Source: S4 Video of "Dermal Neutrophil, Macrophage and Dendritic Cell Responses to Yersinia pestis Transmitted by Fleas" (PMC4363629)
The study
The authors let rat fleas (Xenopsylla cheopis) feed on the ears of anaesthetised mice and use intravital confocal microscopy to film host cells and bacteria in the dermis.

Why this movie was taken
It is the example of a bite site with a low number of transmitted bacteria (roughly ten or fewer). Two fleas blocked with Y. pestis KIM6+ (no virulence plasmid) carrying pMcherry were fed for 50 min on a LysM-eGFP mouse. Green: eGFP, bright in neutrophils, dim in macrophages. Red: mCherry bacteria; the paper notes for similar images that hair and hair follicles also autofluoresce red. Blue: Sytox Blue, nuclei of cells damaged by feeding, marking the bite; shown only at the start. White arrowheads, also only at the start, mark the area containing bacteria. Single panel, 20x objective. Z stacks every 2 min, from about 15 min after feeding; the caption says 4 h, but the clock in the last usable frame reads about 2 h 59 min. No scale bar in the frames supplied.

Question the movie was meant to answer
Do the numbers, positions or movements of bright and dim green cells change around the bite site over time, and do the bacteria move?

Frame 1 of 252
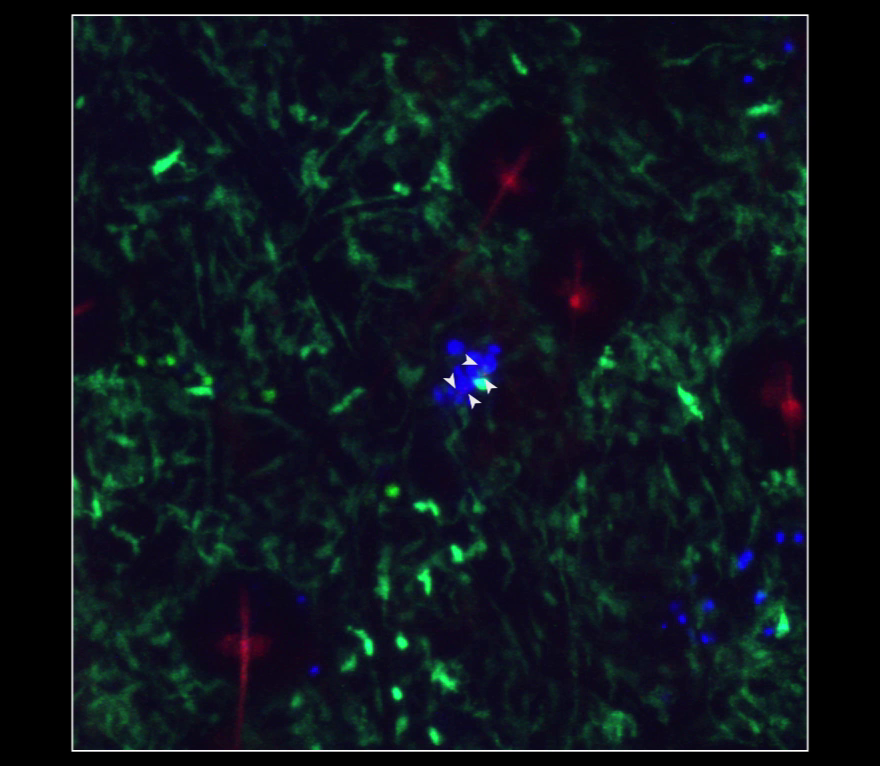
This is living mouse ear dermis shortly after two blocked fleas probed it and delivered *Y. pestis*. Resident macrophages, dim for LysM-eGFP, form a fixed-looking mesh of branched and elongated cells between the hair follicles, whose shafts autofluoresce in cell-poor gaps. Neutrophils, bright for eGFP, normally circulate in blood and are scarce in resting skin. In other sterile and infected skin wounds, damaged cells and resident sentinels release signals that draw them out of vessels, and early arrivals recruit more by secreting LTB4. Bacterial products can add to that call.

The mouthparts have already killed cells: Sytox Blue marks a tight cluster of membrane-compromised nuclei at the bite, with looser groups elsewhere that may be other probing or handling damage. One bright cell, probably a neutrophil, already lies within the cluster. About a dozen more, compact or elongated, are scattered between the bite and the nearby follicle to one side, but they have not gathered at the wound. A still image cannot show whether they are approaching, patrolling or still inside vessels. Inside the arrowheads lie a few tiny mCherry specks, partly masked by the Sytox signal: one against the bright cell and a fainter pair about two cell widths away, in line with very few transmitted bacteria. The movie will test whether so few bacteria, plus the wound itself, shift neutrophils while macrophages stay put.

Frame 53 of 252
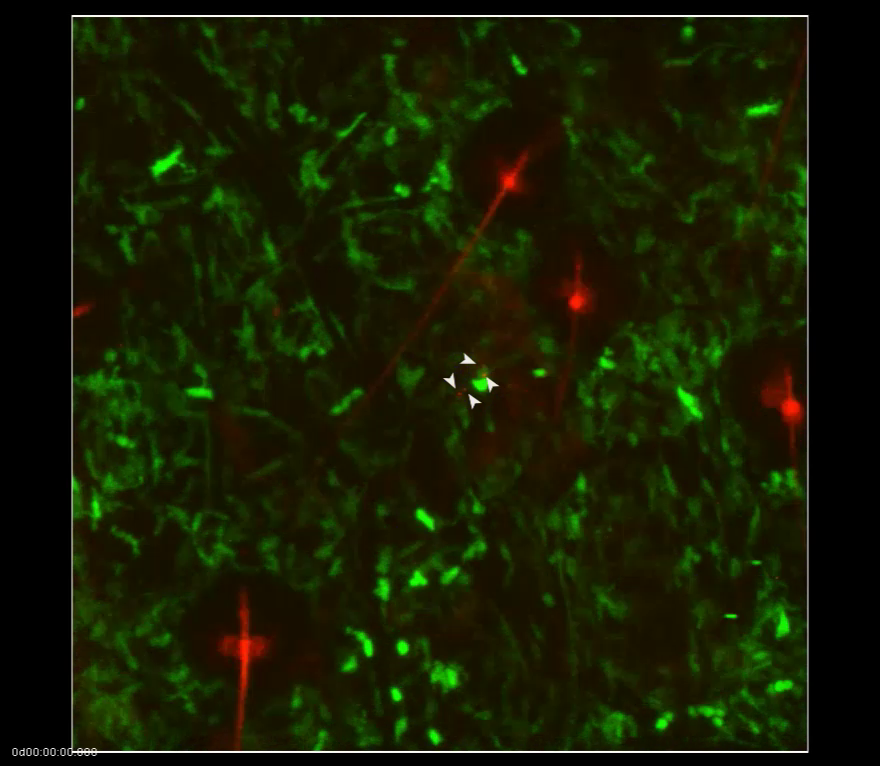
Neutrophils are already motile in this dermis, but they are not yet massing at the bite. The opening view was a held still and the clock only now reads zero, so the differences reflect an unknown, probably short, gap between two acquisitions. Several bright cells between the bite and the nearby follicle have changed shape or shifted slightly, with no shared direction. One compact bright cell now lies close beside the wound, and a few more appear far from it. Two very thin bright streaks are probably cells crossing the scan within a few lines, as leukocytes carried in blood would. Several rounded cells have vanished, perhaps also in transit.

The dim macrophage mesh keeps its positions. With Sytox no longer displayed, a few tiny mCherry specks, probably *Y. pestis*, are visible inside the arrowheads, some beside the bright cell that has stayed there. Contact or uptake cannot be judged. This is the baseline for recruitment.

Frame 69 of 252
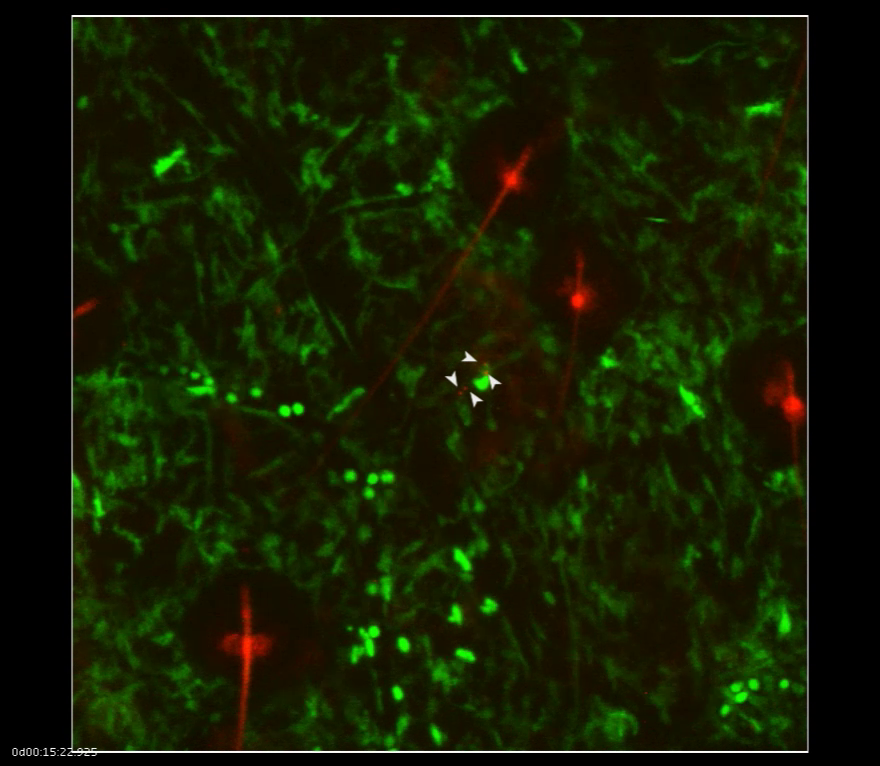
Neutrophils are probably collecting in dermal venules, an early step of recruitment, but they have not reached the bite. Over about 15 min, round bright cells appear in a curved row off to one side of the wound: two by the first scan, about half a dozen now. A second group grows from one cell to four between the bite and the nearby follicle, and another cluster changes membership far from the bite. Their round shape, alignment and sudden appearance suggest cells slowed on endothelium, where selectins and then integrins capture them in other inflamed tissues. With no vessel label, this is inference, and sluggish flow could also pack cells.

The irregular bright cells near the follicle crawl and change shape, some moving away from the bite. The cell noted beside the wound was gone by the next scan, so it was probably passing through, not an arrival. The bright cell at the bite stays, and both the mCherry specks and the macrophage mesh hold position.

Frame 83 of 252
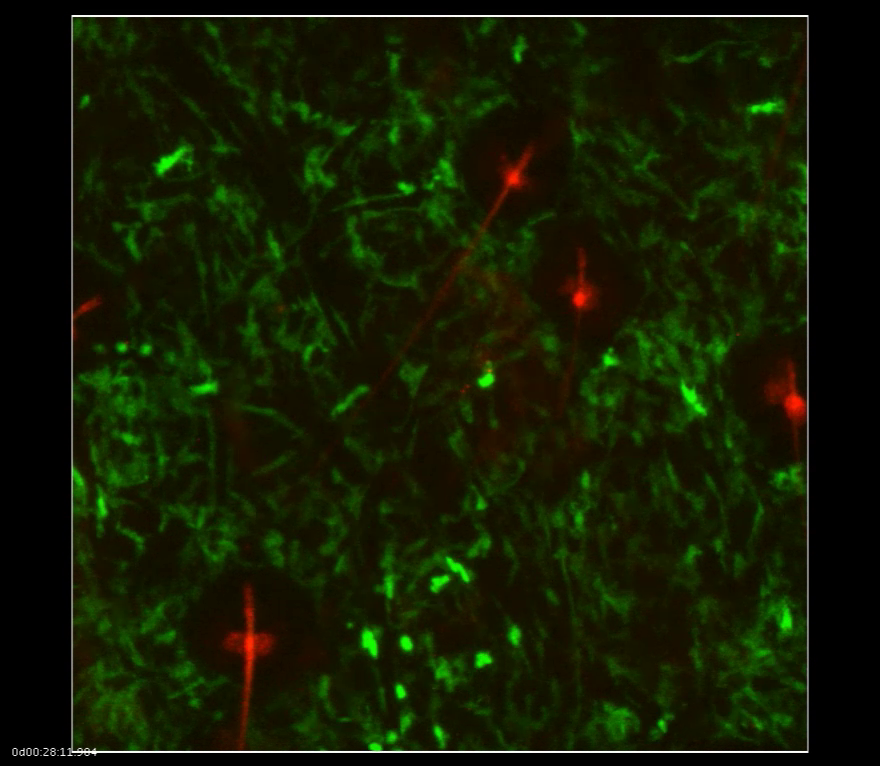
Neutrophils are still passing through this dermis rather than accumulating in it. The round bright cells, which I earlier read as collecting in venules, do not stay: the curved row is nearly gone by the next scan. A new set then lies between the bite and the nearby follicle, and by 28 min that too has cleared, while three round cells appear along another stretch. This repeated turnover along a few shared tracks fits cells rolling on selectins without integrin arrest, or slow blood flow. One moving cell caught in successive z slices could also give several spots, so the rows may overcount cells.

The irregular neutrophils near the follicle behave as tissue crawlers. Two meet, press together and partly separate, having shifted only slightly toward the bite; another drifts away from it, and others barely move. No shared gradient is evident yet. The bright cell at the wound persists beside the mCherry specks, which hold position, as does the macrophage mesh.

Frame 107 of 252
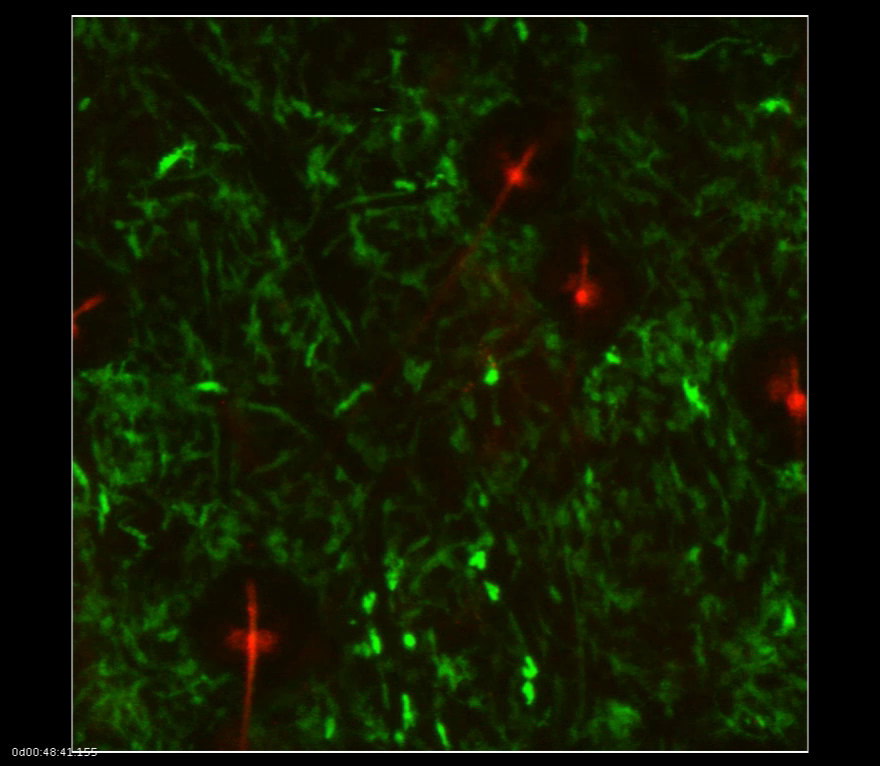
The neutrophils near the follicle are crawling vigorously within their patch of dermis, but by 48 min the bite has still recruited none. The pair I followed earlier separates, then only one bright cell remains clear there. It rounds up and moves slightly toward the wound. Beside it, other cells meet, stretch into line and separate again, as if sharing a track, perhaps a vessel wall or collagen bundle. One ends nearer the bite and two farther away, though identities are uncertain between scans.

Not all rounded cells are passing through, as my last note implied: one compact cell near the follicle has held its place since the first scan, nearly 50 min, so it is firmly adherent or a resting tissue cell rather than one caught in transit. Elsewhere, round cells still appear and vanish between scans.

The bright cell at the wound changes shape but stays, so it is probably alive. The mCherry specks and macrophage mesh hold position. Any attractant from the bite is probably still too weak to align these crawlers.

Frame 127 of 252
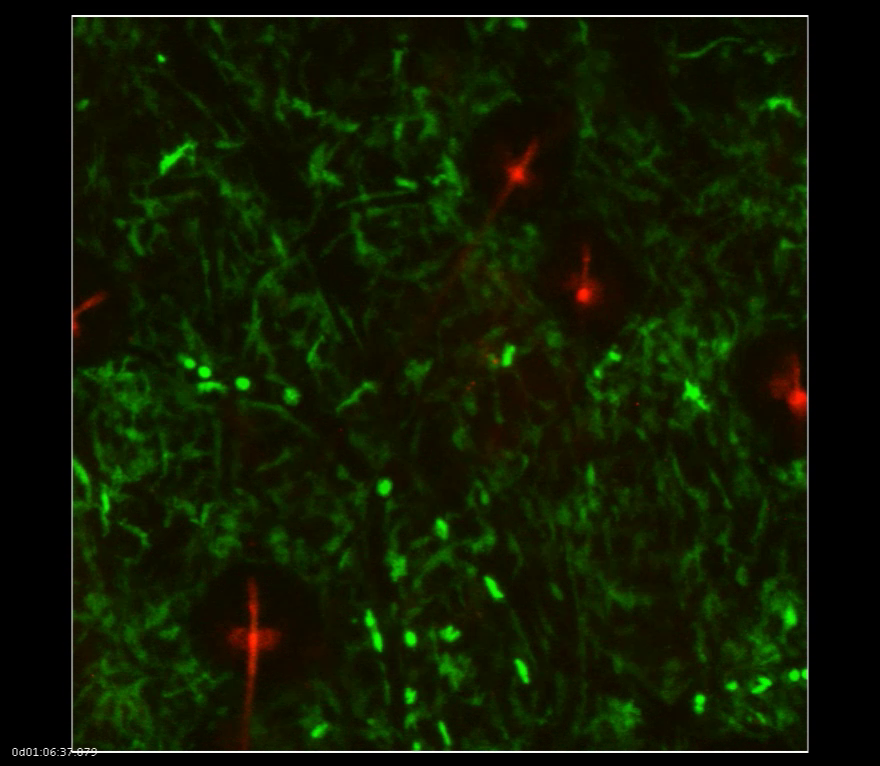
Neutrophils still pass through this dermis in bursts at 67 min, and the bite is not yet drawing cells in. Round bright cells appear in two places far from the wound. In one, they line up in a new row within the last two sampled scans. In the other, they are present from 51 min onward with shifting membership, so some may be slowing or adhering to a vessel wall rather than just flowing past. The bright-cell total across the field is no higher than in the first half hour, so this is turnover, not build-up. Between the bite and the follicle, a curved rod-shaped cell holds its place for about 10 min, is gone by 64 min, and a round cell then lies nearby. A neutrophil squeezed into a narrow capillary would look like this.

The crawlers still disagree: one from the cluster probably moves slightly nearer the bite and stalls, while its neighbours move away. The compact cell by the follicle has now stayed more than an hour.

The cell at the wound elongates, then shifts slightly off the mCherry specks, so it is alive, motile and not firmly attached to them. With it aside, the brightest speck lies on a dim eGFP-positive structure with thin processes, probably part of a macrophage, whereas the fainter pair does not. The specks and macrophages hold position.

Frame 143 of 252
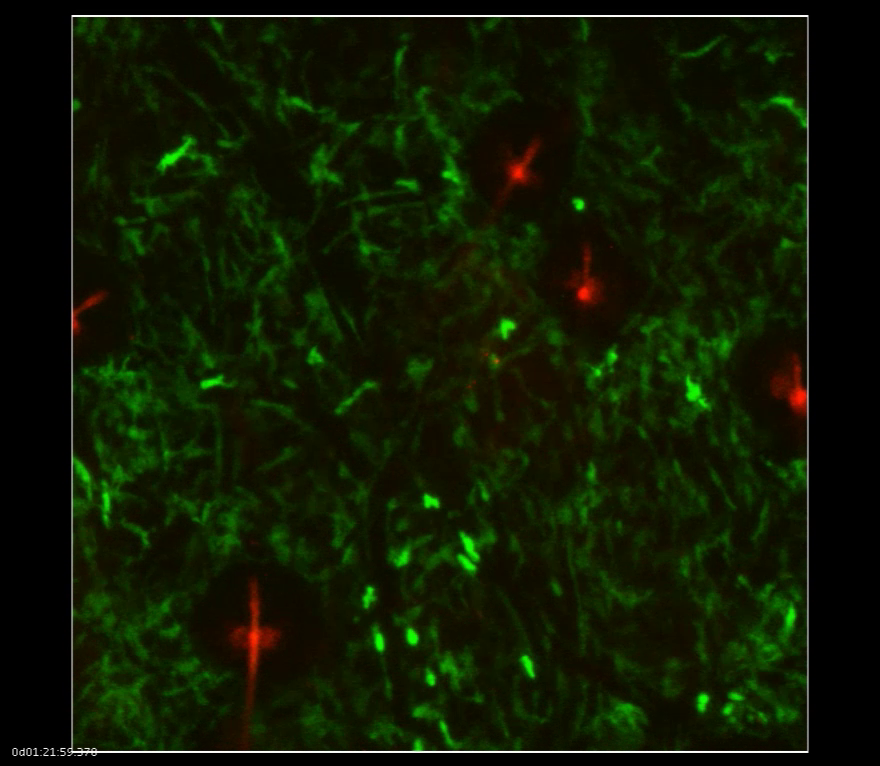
Several neutrophils near the follicle converge by crawling, but the bite itself still gains no cells by 82 min. One elongated crawler moves over about 10 min to lie beside a slower neighbour. A second takes much the same route, and by the last scan two cells, probably these two, lie side by side while the neighbour sits apart. Each ends slightly nearer the wound, so a weak gradient is possible. Yet the leader partly doubles back and all stay well short, so mutual attraction, for example through LTB4, or a shared tissue path would also explain it.

The new row of round cells was transit: all are gone by the next scan. Far from the bite, a different row forms and thins around one cell that keeps its place, suggesting a few cells arrest while most pass. The compact cell by the follicle has now stayed about 80 min.

The neutrophil at the wound changes shape, then crawls farther from the mCherry specks, which stay put, so it has not carried those off. The macrophage mesh shows no clear change.

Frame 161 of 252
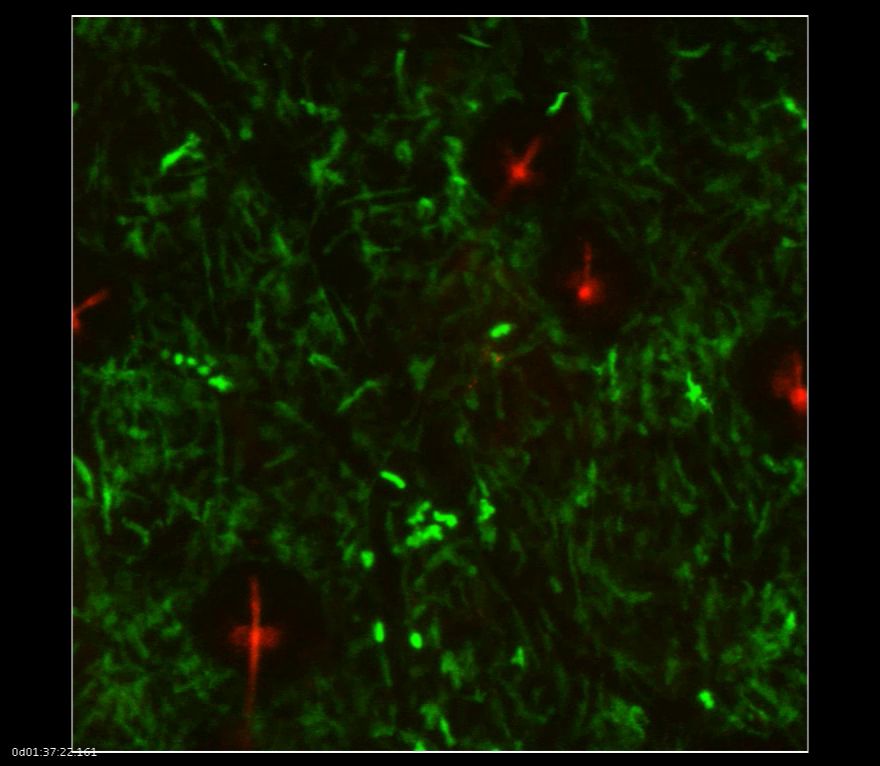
The neutrophils are building a small local cluster between the follicle and the bite, not at the bite. Over 15 min, two cells from the far side crawl several body lengths and apparently join their neighbours, while a cell already closer to the bite drops back slightly to meet them. By 97 min about five, probably, touch in one patch, where boundaries blur and counts are uncertain. Convergence from different sides points to a local focus rather than a gradient from the wound, so it weakens the bite-directed reading I raised last time. In other injured tissues, such clusters grow by LTB4 relay around a dying cell; an unseen minor injury or venule exit could also be the focus.

Not every neighbour joins: a rod-shaped cell just outside holds still for about 8 min, and two compact cells by the follicle stay put.

The neutrophil at the wound stretches and shortens beside the mCherry specks but stays nearby. The specks hold position. The macrophage mesh looks still, yet its dim cells show a very slow net slip toward the bite, about a tenth of a neutrophil width over these 15 min, which may be the first sign that they sense the wound.

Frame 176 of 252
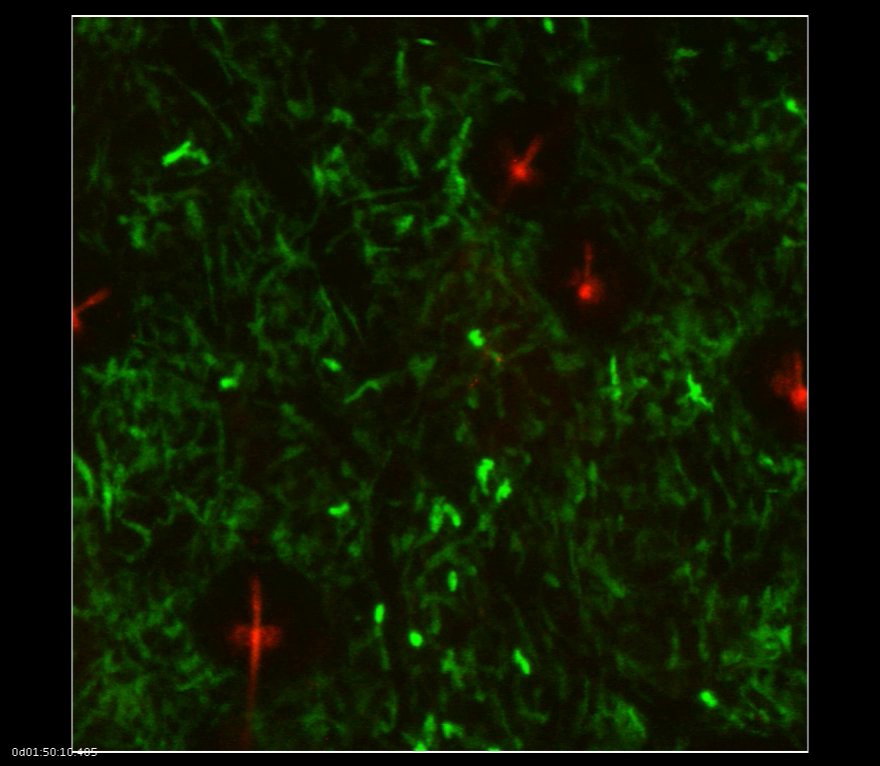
The neutrophil cluster breaks up instead of growing, so my reading of a building focus was premature. By 102 min the touching cells have separated, and by 110 min about four bright cells remain in two loose groups, one slightly nearer the bite. At least one probably crawls away from the bite, while another advances toward it and then falls back beside a neighbour. In other tissues, swarms grow when neutrophils touching dead tissue start a sustained LTB4 relay (PMC7372224). Here any signal was probably brief, or the cells simply met on shared paths.

The neutrophil at the wound rounds up, comes back against the mCherry specks, then crawls past to their other side. The specks are not carried off, so it shows no clear capture, though it keeps searching this small area.

Round cells still pass through: one row thins to a single bright cell, and a group far from the bite appears and clears within one scan. Cells that had been still begin to stir. Of the two compact cells by the follicle, one holds while the other creeps about one cell width toward the bite. The dim macrophages continue their very slow net shift the same way. The bite still gains no bright cells.

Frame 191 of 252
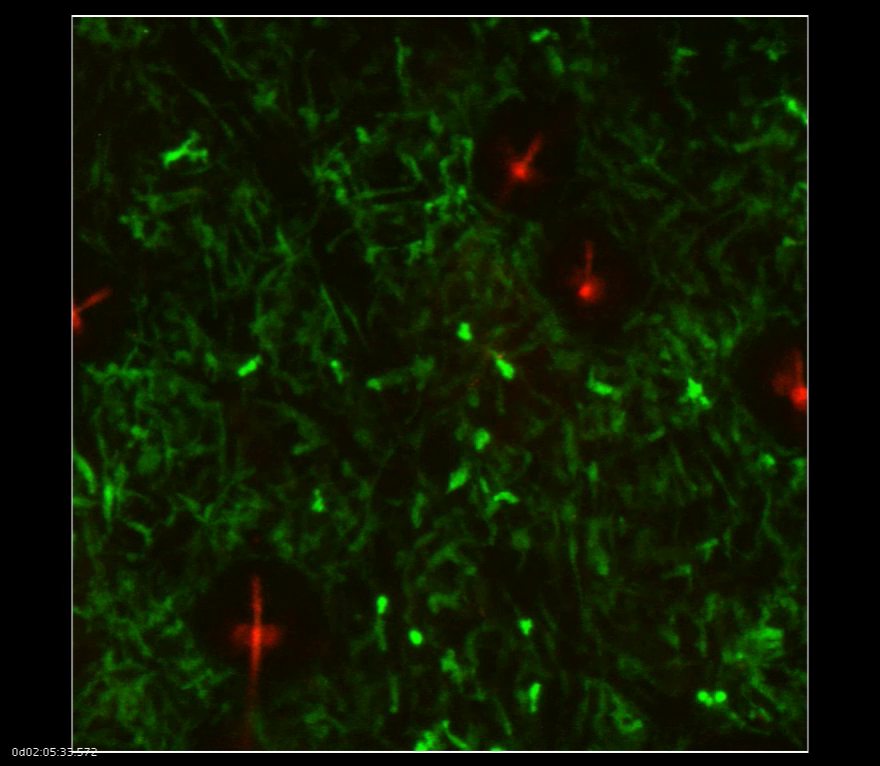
A second neutrophil has now reached the bite, the first clear recruitment in this movie. Between 115 and 125 min one bright cell, probably from the nearer loose group, crawls steadily to the wound over several scans without turning back, and stops against the mCherry signal. The neutrophil already there sits on the opposite side and ends slightly farther away. Such directed crawling suggests local chemotaxis, perhaps to damage products, bacterial products or LTB4 from the resident neutrophil, but one cell could also arrive by chance.

The slower cells make chance less likely, because they now move toward the bite too. The dim macrophages around it shift inward on average about a quarter of a neutrophil width in these 15 min, faster than before, and a brighter branched cell and a formerly still spindle farther out creep the same way by one to two widths. The nearby neutrophils are less consistent: several come together between the bite and the follicle, then loosen by 125 min, with one ending nearer the wound, while an elongated crawler heads steadily away. Far from the bite, a group of round cells appears and largely clears within one scan, as in earlier transits.

The mCherry specks are not carried off, and contact here does not establish uptake.

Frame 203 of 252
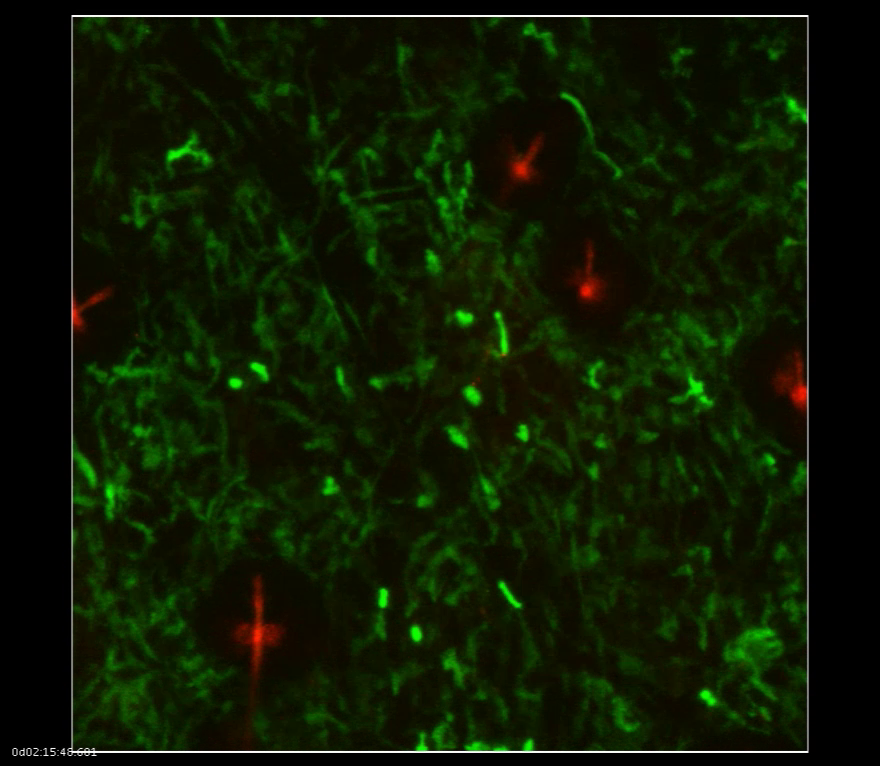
The neutrophils between the bite and the follicle now show their clearest shared bias toward the wound. Between 125 and 136 min, three probably advance together over about 10 min. The leader covers most of its distance by 131 min, then slows and overlaps a second group of mCherry specks beside the bite. Two neutrophils are then on bacteria at once, while the first one stands off several cell widths away. Movement of several cells together supports local chemotaxis over the chance arrival I allowed last time, perhaps with LTB4 from the earlier arrivals reinforcing damage or bacterial cues.

The bacteria are met rather than carried off. The second neutrophil shifts across its specks, then stretches into a thin rod with one end still beside them. The leader backs off slightly, leaving its specks in place, so uptake remains unproven.

Elsewhere, a row of round cells appears and mostly clears within one scan. A long thin streak near a follicle is probably a cell squeezed in, or moving along, a capillary. The dim macrophages keep moving slowly inward, and dim cell bodies begin to fill in around the bite; a branched cell on the far side from the neutrophils is about two widths nearer than at 125 min. The cue therefore reaches more than one cell type and more than one side.

